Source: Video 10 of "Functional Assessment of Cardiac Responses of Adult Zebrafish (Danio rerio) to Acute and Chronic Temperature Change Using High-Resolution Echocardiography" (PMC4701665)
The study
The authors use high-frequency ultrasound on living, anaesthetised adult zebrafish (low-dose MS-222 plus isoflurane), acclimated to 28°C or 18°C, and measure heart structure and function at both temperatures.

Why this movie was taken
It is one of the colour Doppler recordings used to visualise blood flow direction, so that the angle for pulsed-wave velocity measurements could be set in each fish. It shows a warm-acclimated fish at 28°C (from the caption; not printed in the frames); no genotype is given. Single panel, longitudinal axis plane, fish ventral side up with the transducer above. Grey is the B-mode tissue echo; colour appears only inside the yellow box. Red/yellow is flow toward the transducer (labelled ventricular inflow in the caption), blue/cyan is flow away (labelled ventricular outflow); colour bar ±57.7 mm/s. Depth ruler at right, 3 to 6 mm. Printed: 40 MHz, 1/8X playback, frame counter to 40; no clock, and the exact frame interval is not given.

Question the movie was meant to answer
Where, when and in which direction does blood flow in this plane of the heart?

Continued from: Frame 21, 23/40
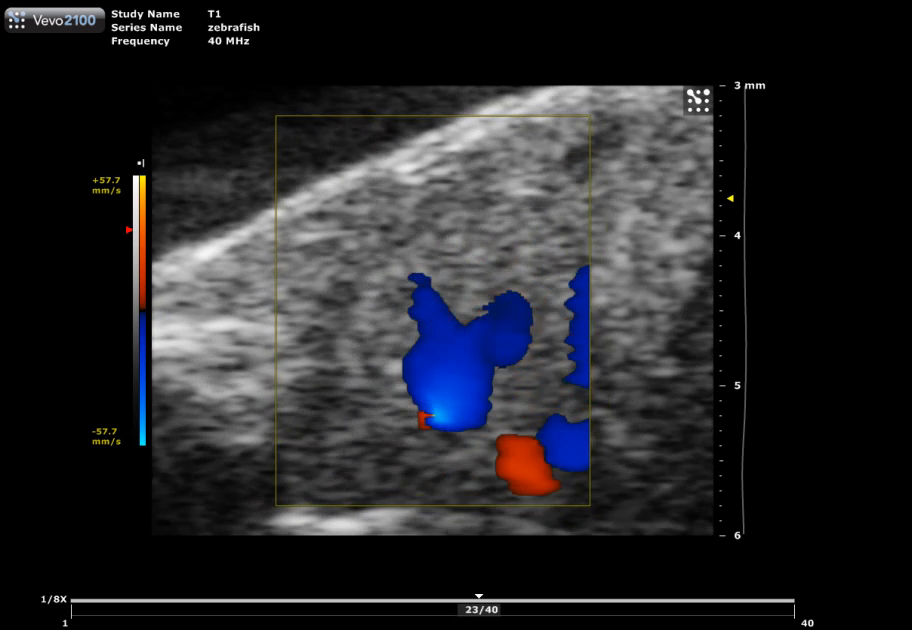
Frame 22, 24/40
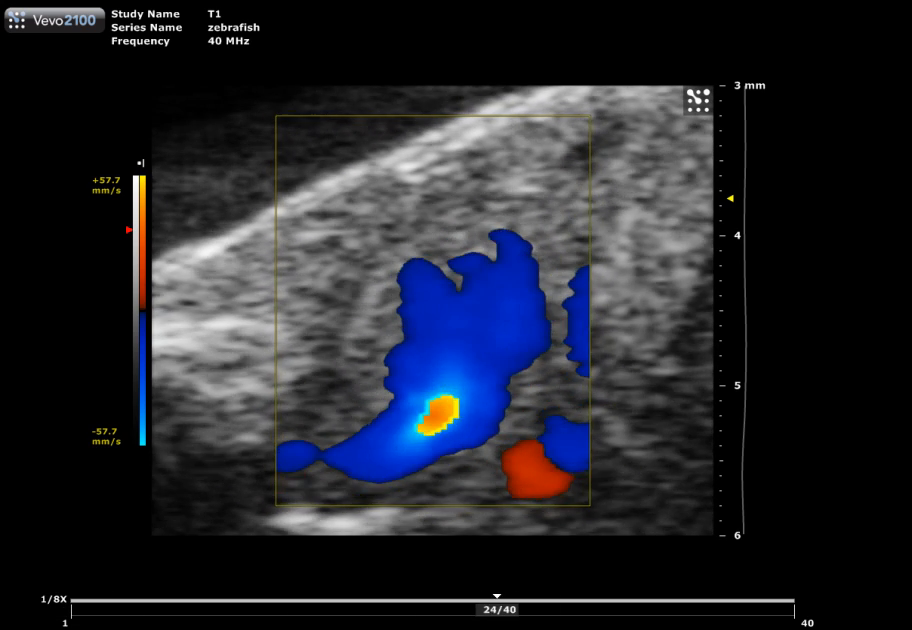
The ventricle has gone from starting to eject to full ejection in one frame, and blood is now passing through the outlet into the presumed bulbus. Outflow had stopped short at about 5.3 mm; it now continues as a tapering stream near 5.5 mm to the far edge of the sampled region. Bulbar flow and the enlarged aliased core, at about 5.1 to 5.3 mm, appear together, as expected if the outlet valve had only just opened at clock 23. The core's complete near-limit rim makes fast forward flow much likelier than backflow.

Moving blood now reaches up to about 3.95 mm across both limbs, so contraction is probably emptying more of the trabeculated lumen. The bulbar stream pinches almost shut near its far end, probably because blood there is still slow or crosses the beam.

The edge flow stays separate and barely changes, so its merging at clock 5 probably reflected adjacency rather than one lumen. The deep flow toward the transducer persists, again compatible with atrial filling.

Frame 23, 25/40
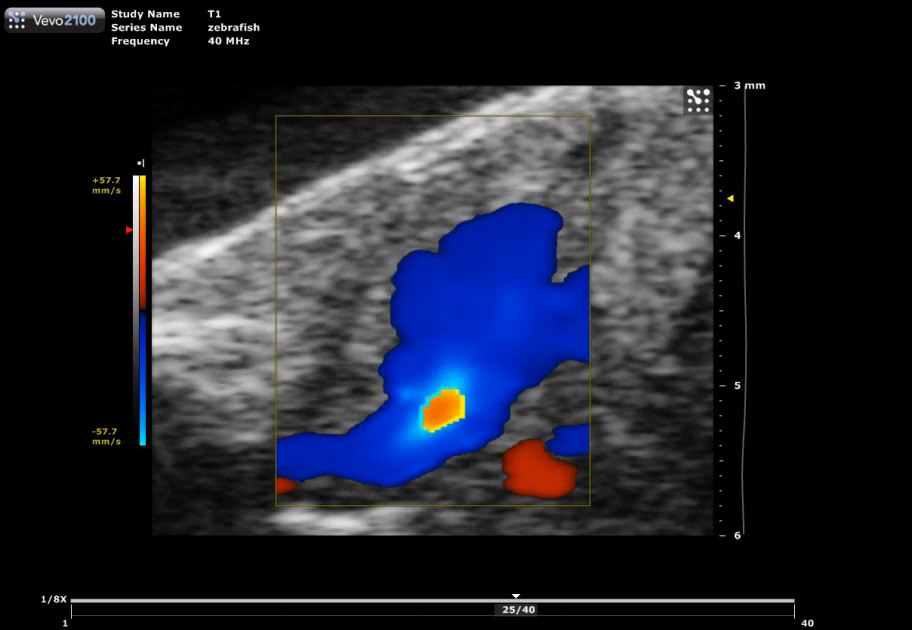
The ventricle is still ejecting strongly, and its stroke now reaches the presumed bulbus as an unbroken stream. The pinch near the far edge of the sampled region has filled in within one frame, leaving a band about 0.3 mm deep. That supports slow or newly arriving blood as the cause of the gap, with bulbar distension also possible. The outlet core near 5.15 mm has become compact and wraps slightly further from the scale limit, so the jet is probably still accelerating.

Outflow now extends ventrally to about 3.8 mm, probably as contraction sets blood moving across more of the trabeculated lumen. It has also joined the edge flow again, with no clear slow boundary. Because this repeats at the same phase as clock 5, my "adjacency only" reading at clock 24 was too firm; part of that region may be ventricular lumen or moving wall.

The deep flow toward the transducer persists. A tiny opposing patch beside the bulbar stream could be a swirl or wall motion.

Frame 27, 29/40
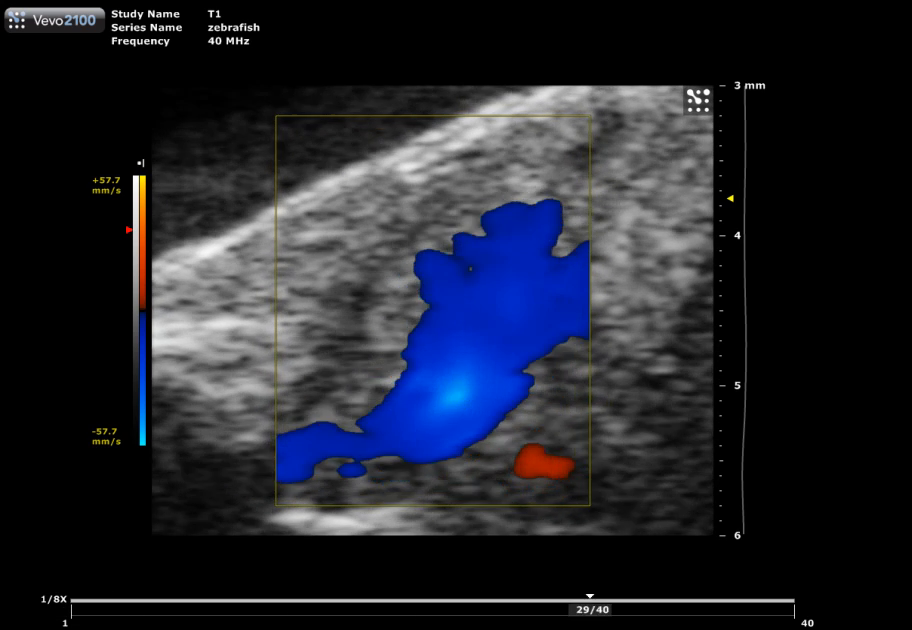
The ventricle is in late ejection: its outlet jet has passed peak and slowed, although the lumen is still emptying. The aliased core held its size at first, then shrank to a speck and vanished, leaving unwrapped outflow below the scale limit near 5.05 mm. Peak velocity therefore came at about clock 25 to 26, probably as contraction weakened relative to rising bulbar pressure. Outflow still reaches about 3.75 mm, but its outlet-side margin has retreated, so some blood there has probably slowed below detection.

The bulbar stream stayed broad until the last frame, then narrowed abruptly just beyond the outlet while remaining deep farther on. This fits falling supply to a bulbus still passing stored blood onward, though transverse flow could also drop out.

The deep flow toward the transducer halves in area over these four frames but persists through ejection, as in the first beat, which fits atrial filling that slows during ventricular systole. With aliasing gone, a reversed patch at valve closure, as at clock 11, would favour leaflet motion or backflow.

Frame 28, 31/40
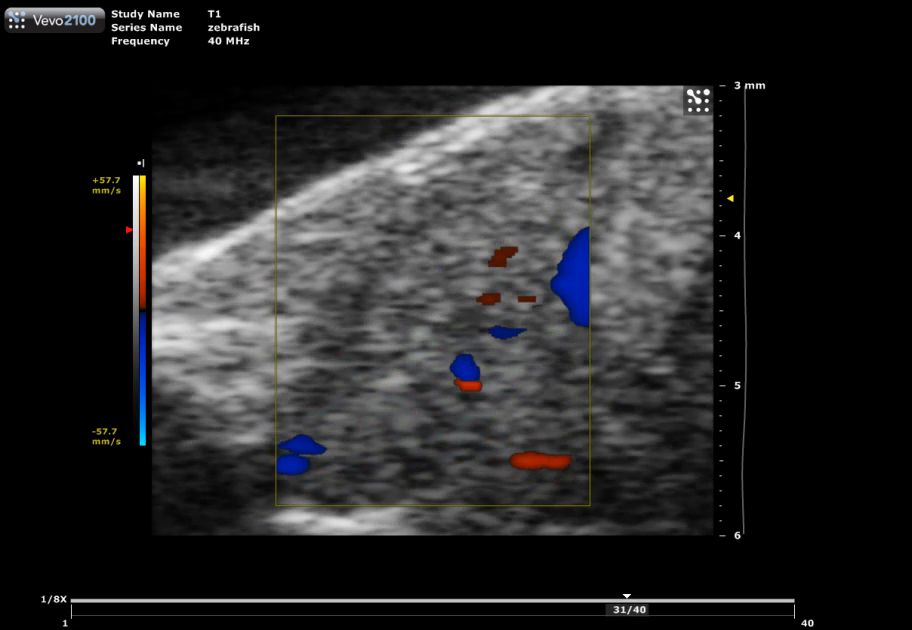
The ventricle has ended its second ejection and is probably relaxing with both valves shut. Outflow collapsed within two frames from a broad stream to slow fragments at about 4.65 and 4.8 to 5.0 mm. This falls about 19 frames after the first collapse, so visible ejection takes roughly 8 of 19 frames.

A tiny reversed-sign patch has appeared near 5.0 mm, beside the former jet focus. The jet had already slowed below the aliasing limit and the patch borders only slow outflow, so my test favours outlet leaflets swinging shut or a brief backflow. A small eddy remains possible.

Very slow motion toward the transducer at 4.1 to 4.4 mm could be recoiling myocardium or the earliest filling, but no inflow stream has formed.

The bulbar stream has shrunk to two remnants, perhaps continuing run-off. The edge flow survives alone again, so it must have a source besides ejection. The deep flow toward the transducer also outlasts ejection, favouring atrial filling over contraction-driven tissue displacement.

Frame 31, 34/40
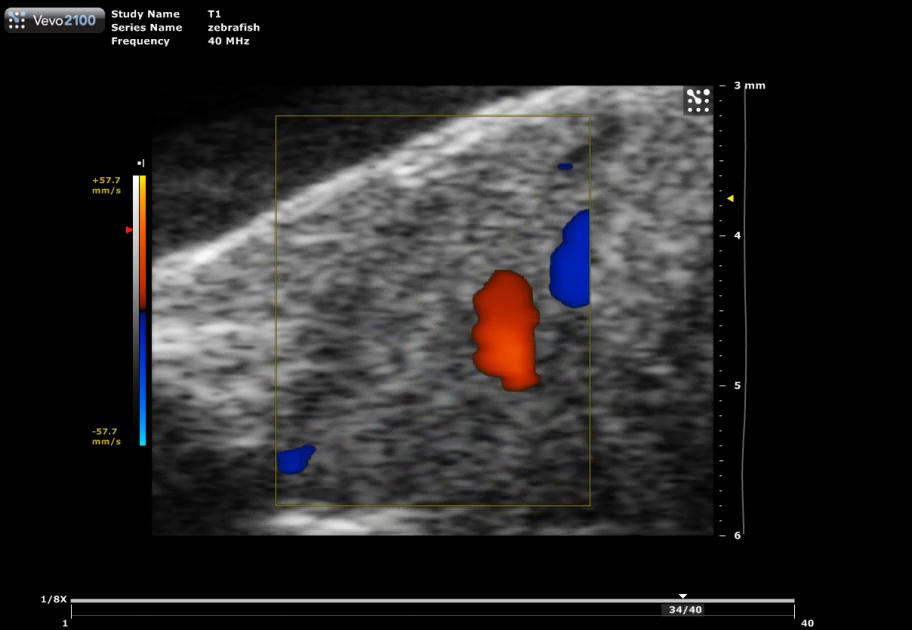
The ventricle has relaxed and begun its third filling, so the atrioventricular valve has almost certainly reopened. The last outflow fragments vanished within a frame, ventricular flow then fell almost to nothing, and inflow appeared abruptly between about 4.25 and 5.05 mm. The gap of about two frames fits isovolumic relaxation. The fastest blood, near 4.75 mm, is only around mid-scale, as in the early filling at clock 16, which supports the 19-frame cycle. If the atrium again adds a kick, inflow should surge at about clock 37.

The slow motion toward the transducer coalesced near 4.4 mm but faded before inflow began, so it was more likely myocardial recoil or drifting blood than the start of filling. The reversed patch near 5.0 mm disappeared too, which fits a transient at outlet closure and gives no sign of a sustained leak.

The deep flow toward the transducer outlasted ejection only briefly and ended before inflow, as after the first beat. Atrial filling confined mostly to ventricular systole would behave this way, although tissue displacement is not excluded. The edge flow and presumed bulbar remnant persist through the pause, so neither depends directly on ventricular filling or ejection.

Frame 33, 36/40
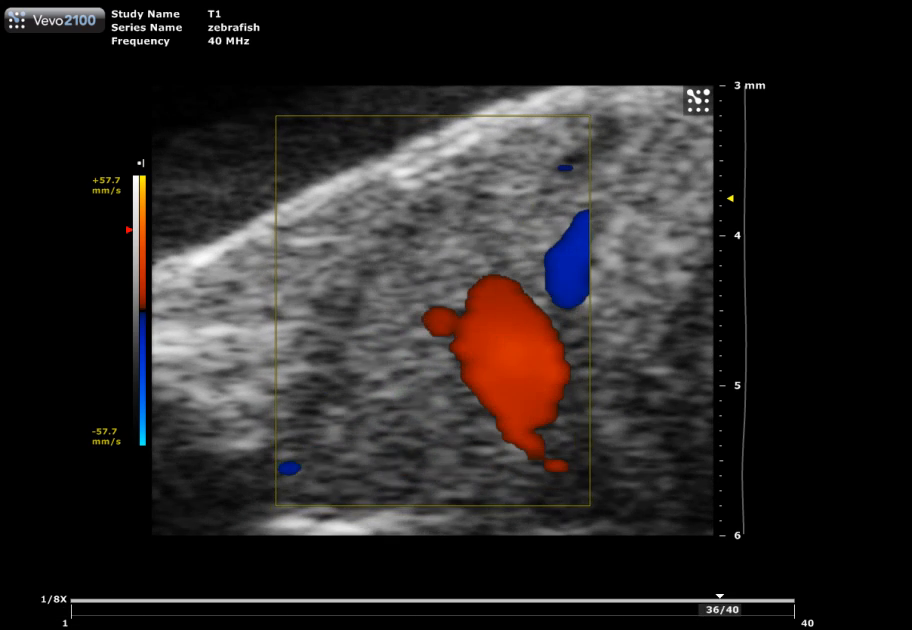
The ventricle is still in early, probably passive filling, with a larger cross-section of blood moving but no added speed. Over two frames the inflow stream roughly doubled in width and lengthened dorsally from about 5.05 to 5.5 mm, while its ventral end stayed near 4.25 mm. Its fastest blood, near 4.8 mm, eased slightly. This fits the relaxed ventricle's early pull having just passed its peak, or the atrioventricular leaflets opening wider and spreading the flow.

The thin dorsal tail appeared last, so blood on the presumed atrial side has probably just become fast enough to detect. The same lengthening preceded the surge in the previous cycle, but the atrial kick predicted for clock 37 has not yet begun.

The side branch has returned near 4.55 mm, suggesting a fixed route into the trabeculated lumen. The presumed bulbar remnant has shrunk steadily, consistent with waning run-off, while the edge flow barely changed.

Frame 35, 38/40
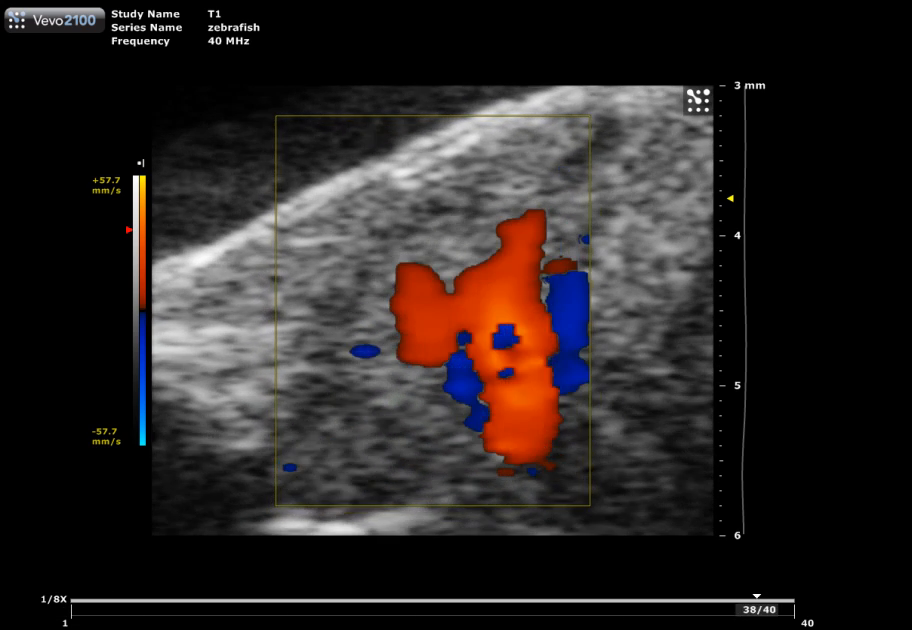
The atrium has probably begun contracting, adding the predicted kick to the third ventricular filling. Inflow barely changed at first, then within one frame sped up, lengthened to about 3.8 to 5.5 mm and broadened its side branch. An abrupt surge after a slow plateau fits active atrial emptying better than continued ventricular suction, though atrial wall motion is unresolved. It came one frame later than I predicted, putting this cycle at about 19 to 20 frames.

Reversed-sign patches near 4.65 and 4.9 mm again lie within the fastest stream. At this phase last cycle they fused into an aliased core one frame later, so aliasing is likely, but without near-limit borders leaflets or eddies remain possible.

Slower opposing flow again flanks the inflow, strengthening the link to recirculation or wall displacement. The edge flow shifted deeper as the surge began, so calling it independent of filling was too strong; it probably combines sources. The tiny presumed bulbar remnant shows no renewed ejection.

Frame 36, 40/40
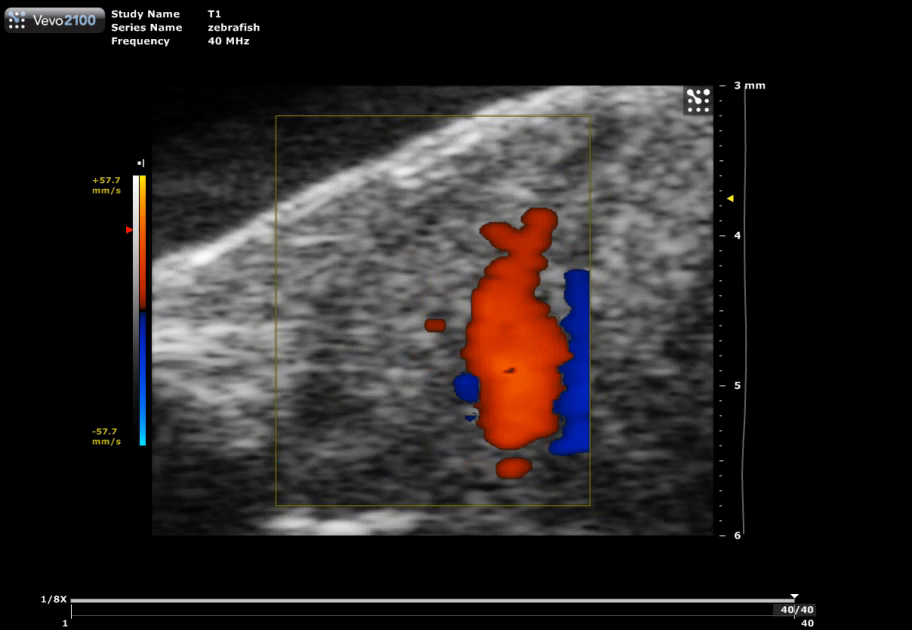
The atrial push is probably past its peak, but the ventricle is still filling as the recording ends. The inflow stream remains continuous from about 3.8 to 5.4 mm, forking ventrally in the presumed lumen, while its fastest blood has slowed slightly, from about 42 to 35 mm/s. The side branch has shrunk to a speck, so the slower blood there probably dropped below detection first.

The reversed-sign patches have almost vanished. Last cycle they fused into an aliased core one frame after this stage, but two counter steps separate these frames, so such a core could have come and gone unseen and its absence is no evidence against it. The flow now looks most like clock 1, just before inflow faded and a reversed patch stood out, so this beat is probably a little short of that stage.

Opposing flow near the outlet has waned, yet the edge flow has lengthened to about 5.45 mm, as at clock 1. The two probably have different sources, and the deep part of the edge flow seems tied to the atrial push. The presumed bulbar remnant is gone and no outflow has appeared, so a third ejection is not captured.

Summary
The zebrafish ventricle alternates between filling from the atrium and ejecting into the bulbus arteriosus, with valves keeping flow one-way. The recording begins late in one filling (clock 1–2) and contains two ejections, from about clock 4 to 11 and 23 to 31. Each ejection gathered blood from two limbs of the presumed lumen, accelerated it past 57.7 mm/s at a focus near 5.1 mm, and sent it onward into the bulbus. The jet eased before the broader flow collapsed.

A short pause followed each ejection, fitting isovolumic relaxation. Filling resumed at about clock 15 and 34, slowly at first. It then surged at about clock 18 and 38, probably as the atrium contracted. The fastest filling seen came at clock 19, and inflow had collapsed by clock 21. The switch to ejection was very brief. The third filling was unfinished at clock 40.

The cycle repeated every 19–20 frames, with visible ejection taking 7 to 8. Without a frame interval, this gives no heart rate. Clocks 10, 20, 30 and 39 are missing, so brief events there are lost.

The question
The movie answers direction and order clearly, and location partly. Filling blood moves toward the transducer along a nearly vertical path from about 5.5 to 3.8 mm (clock 1, 16–21, 34–40). Ejected blood moves away along a separate oblique path from about 3.8 to 5.3 mm, then on near 5.5 mm (clock 4–11, 23–31; clock 29 shows the whole route). The two paths overlap in the presumed lumen, but the outlet focus lies roughly 0.5 mm from the inflow peak. The two streams alternate.

Chamber walls and valves are unresolved here. A labelled B-mode recording of a matching view (S1 Video) puts the bulbus on the distal outflow path and the atrium beside the deep opposing streams. The deep flow toward the transducer appeared with each ejection and faded before filling, so it is probably atrial refilling. Edge flow seems to have two parts. A shallow part (about 3.9–4.5 mm) runs on through pauses and early filling and may be a neighbouring vessel or tissue. A deeper part appears with the atrial surge, lingers into ejection, and may be blood or wall displaced by the atrium. Neither is identified. Aliasing and beam angle prevent reading true peak speeds.

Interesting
1. Filling came in two steps, slow and then abruptly faster (clock 15–19, 34–38). In the first, inflow widened while its fastest blood slowed slightly, from about 27 to 23 mm/s, before the surge aliased. Two other warm-acclimated fish at 28°C (S11, S12) show the same sequence. Pulsed-wave Doppler in other adult zebrafish also finds a small early wave and a larger atrial one (PMC5278526). I am confident of the steps and fairly confident of the cause. Pulsed-wave Doppler at the inlet with simultaneous ECG and atrial wall tracking would test it.

2. A reversed-sign patch sat near the outlet as ejection ended (clock 11, 31). It could be closing leaflets or brief backflow. Clock 31 is the stronger case because the jet had already dropped below the aliasing limit. A similar patch appears at the end of some, but not all, ejections in S12. Confidence is low to moderate, since an eddy is possible. Faster imaging with a higher velocity limit, plus pulsed-wave sampling on both sides of the valve, could separate these.

3. Slow flow in the bulbus region outlasted ejection in both beats (about 4–5 mm/s along the beam). It held nearly steady until the atrial surge in the first beat (clock 12–18) and dwindled through filling in the second (clock 31–38). The elastic bulbus is known to recoil and sustain flow to the gills (PMC8596013), which could explain this. Confidence is low, because the signal is a tiny patch at the box edge and slow wall motion could look similar. Bulbar diameter measured alongside ventral aortic flow, at 28°C and 18°C, would test this.

